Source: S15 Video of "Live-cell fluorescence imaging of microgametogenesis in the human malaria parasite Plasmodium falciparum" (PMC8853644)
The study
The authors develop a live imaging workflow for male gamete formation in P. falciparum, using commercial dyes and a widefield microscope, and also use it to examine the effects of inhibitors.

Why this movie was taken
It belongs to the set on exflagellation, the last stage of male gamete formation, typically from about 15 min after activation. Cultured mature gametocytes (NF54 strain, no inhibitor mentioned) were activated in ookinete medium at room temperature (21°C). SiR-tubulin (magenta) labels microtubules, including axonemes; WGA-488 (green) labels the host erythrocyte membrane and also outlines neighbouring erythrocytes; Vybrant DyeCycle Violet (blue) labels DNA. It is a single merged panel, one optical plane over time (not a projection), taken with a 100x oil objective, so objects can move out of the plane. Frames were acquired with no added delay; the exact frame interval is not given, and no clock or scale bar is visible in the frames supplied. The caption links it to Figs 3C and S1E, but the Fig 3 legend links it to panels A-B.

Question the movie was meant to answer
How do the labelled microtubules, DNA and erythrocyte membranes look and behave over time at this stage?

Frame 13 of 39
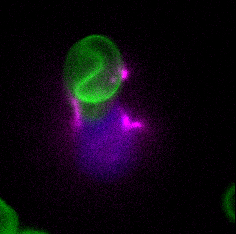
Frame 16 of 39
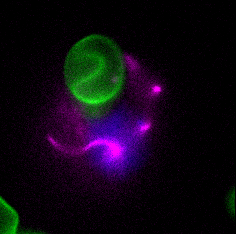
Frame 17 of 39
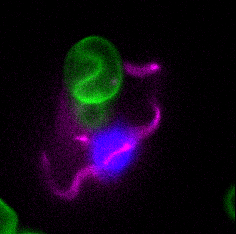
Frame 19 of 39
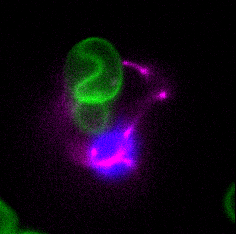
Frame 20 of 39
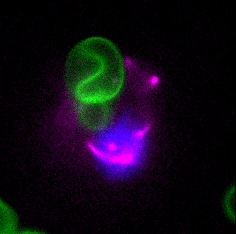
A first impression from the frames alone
A DNA focus stays near the exit point of a beating axoneme instead of travelling outward. Seen: a small DNA-dye focus lies beside a tubulin spot in frames 13-16, then on the inner part of the curved limb in 17 and 21, more weakly in 22 and 26. It appears near the same distance from the main DNA mass each time. Equally bright tubulin spots farther out (frames 16, 20, 24) show no such DNA fringe, which argues against channel bleed-through. The focus sits on different sides of the tubulin in different frames, so a time lag between channels on a moving axoneme could produce the offset. Inference: a little DNA is hitched to the axoneme but jammed at the exit. A chromatin thread still continuous with the main mass is also possible.

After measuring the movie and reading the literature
Small DNA bead seen briefly on flagellum base
In one malaria parasite releasing its whip-like male gametes, a tiny patch of DNA stain appears for about two seconds on the base of one flagellum, about 1.5-2.3 micrometres from the main DNA where best seen; the stain is real, but nothing measured shows that it is stuck or detached.

When a malaria male gametocyte exflagellates, each flagellum should leave with one genome copy. The first reader saw a small DNA spot near the base of one beating flagellum and proposed DNA hitched to the axoneme but jammed at the exit.

What speaks against it comes first. The limb just outside the nucleus is visible in 16 of 39 frames, and DNA excess is on it in 9. It is missing from all 6 visible frames outside the reader's window, and almost gone in frame 18 although the limb is in focus. The tests that would show jamming, such as a basal-body marker, 3D connection to the nucleus and lag correction, cannot be run on this single-plane merged movie.

Within the window the spot is real: excess in 9 of 10 testable frames, with a strict peak in 6. The movie draws tubulin with equal red and blue, so blue minus red isolates DNA. In frames 17, 21, 22 and 26 the focus lies along the limb, about 1.5-2.3 um from the bright DNA; in frame 25 it is closer. Bleed-through is excluded: 0 of 2,612 near-nuclear and 3 of 11,632 distal tubulin pixels carry signal. In frames 13-16 the fringe is inside nuclear haze beside saturated tubulin, so its identity with the later spot is inferred.

'Jammed' is unsupported. The spot is seen for about two seconds, and rough loop traces (107, 116, 105, 108 px in frames 18, 22, 23, 33) show no outward growth against which to be stuck.

In the sister movie S16, one tapered DNA tongue advances along an axoneme within a few frames, with about 5-10% of displayed DNA against 0.3% for the bead. The bead was not found in the 3 other movies opened, two of which were weak tests. The simplest reading is the dense in-focus part of a nuclear extension entering the flagellum. Frames 21 and 26 show a bridge; frames 17 and 22 show a zero gap, which display clipping or a real separation could give.

The source paper says gametes carry 1n but does not describe this bead in the passages and figures seen. The nearest opened paper, PMC10719364, shows nuclei coiling on axonemes in P. berghei by EM. What is left as new is a brief live view in one flagellum of one P. falciparum cell. Raw two-colour volumes with a basal-body marker would settle thread, fragment or stall.

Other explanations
1. Small detached DNA fragment or lagging chromosome on the axoneme (15%). For: zero gap in 17 and 22; 0.3% of displayed DNA. Against: bridges in 21 and 26; clipping and defocus can hide a thread. Untested: 3D connection.

2. Nuclear lobe or out-of-focus nuclear material crossing the limb by chance (15%). For: frames 13-16 and 25 are in or beside haze; a DNA spur exists at the top of the mass; no focus in frame 18 or in the 6 visible frames outside the window. Against: in 17, 21, 22, 26 the focus is elongated along the limb and lies on it in different positions.

3. SiR-tubulin bleed-through, alone or summed with haze (<3%). Against: 0 of 2,612 and 3 of 11,632 control pixels.

4. Channel time lag. It cannot create DNA signal but can create sideways offsets; colours are switched in sequence. Not correctable here.

5. Stalled or jammed genome export (about 7%, overlapping with 1 and the main reading). Untested: needs position relative to the basal body and longer tracking.

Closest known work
Nearest: PMC10719364 (opened in part), fixed P. berghei volume EM: nucleus coils around the axoneme in exflagellating and free microgametes, beginning inside the cell, continuous with the parent nucleoplasm. Same: DNA-containing material on the axoneme during emergence. Left as new: a live view in P. falciparum of a small DNA focus near the exit, in 1 flagellum of 1 cell.

PMC10470552 (opened in part): P. falciparum EB1 knockout flagella mostly lack DNA. Same: loading can fail while flagella emerge. Differs: mutant, fixed.

PMC9338275 (opened in part): live P. falciparum exflagellation with tubulin and membrane dyes; no DNA dye mentioned in passages read.

PMC4441282 (not opened; search opening only).

PMC8853644 (source, opened): states 1n per gamete, no such measurement.

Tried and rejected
Bleed-through near and far from the nucleus (rejected). Persistence through the whole movie (rejected: 0 of 6 visible frames outside the window). A fixed distance from the nucleus (not supported: 7-21 px across frames 17-26). The frame 13-16 sideways offset as true displacement (not measurable). Absolute ploidy (rejected: saturation and black-level clipping). Loop length as an emergence clock (rough; traces in frames 15, 26, 32 and 37 follow low contrast). S17 as a flagellar test (cell-body overlap). A file named s019 is the main movie and could not be opened as another.

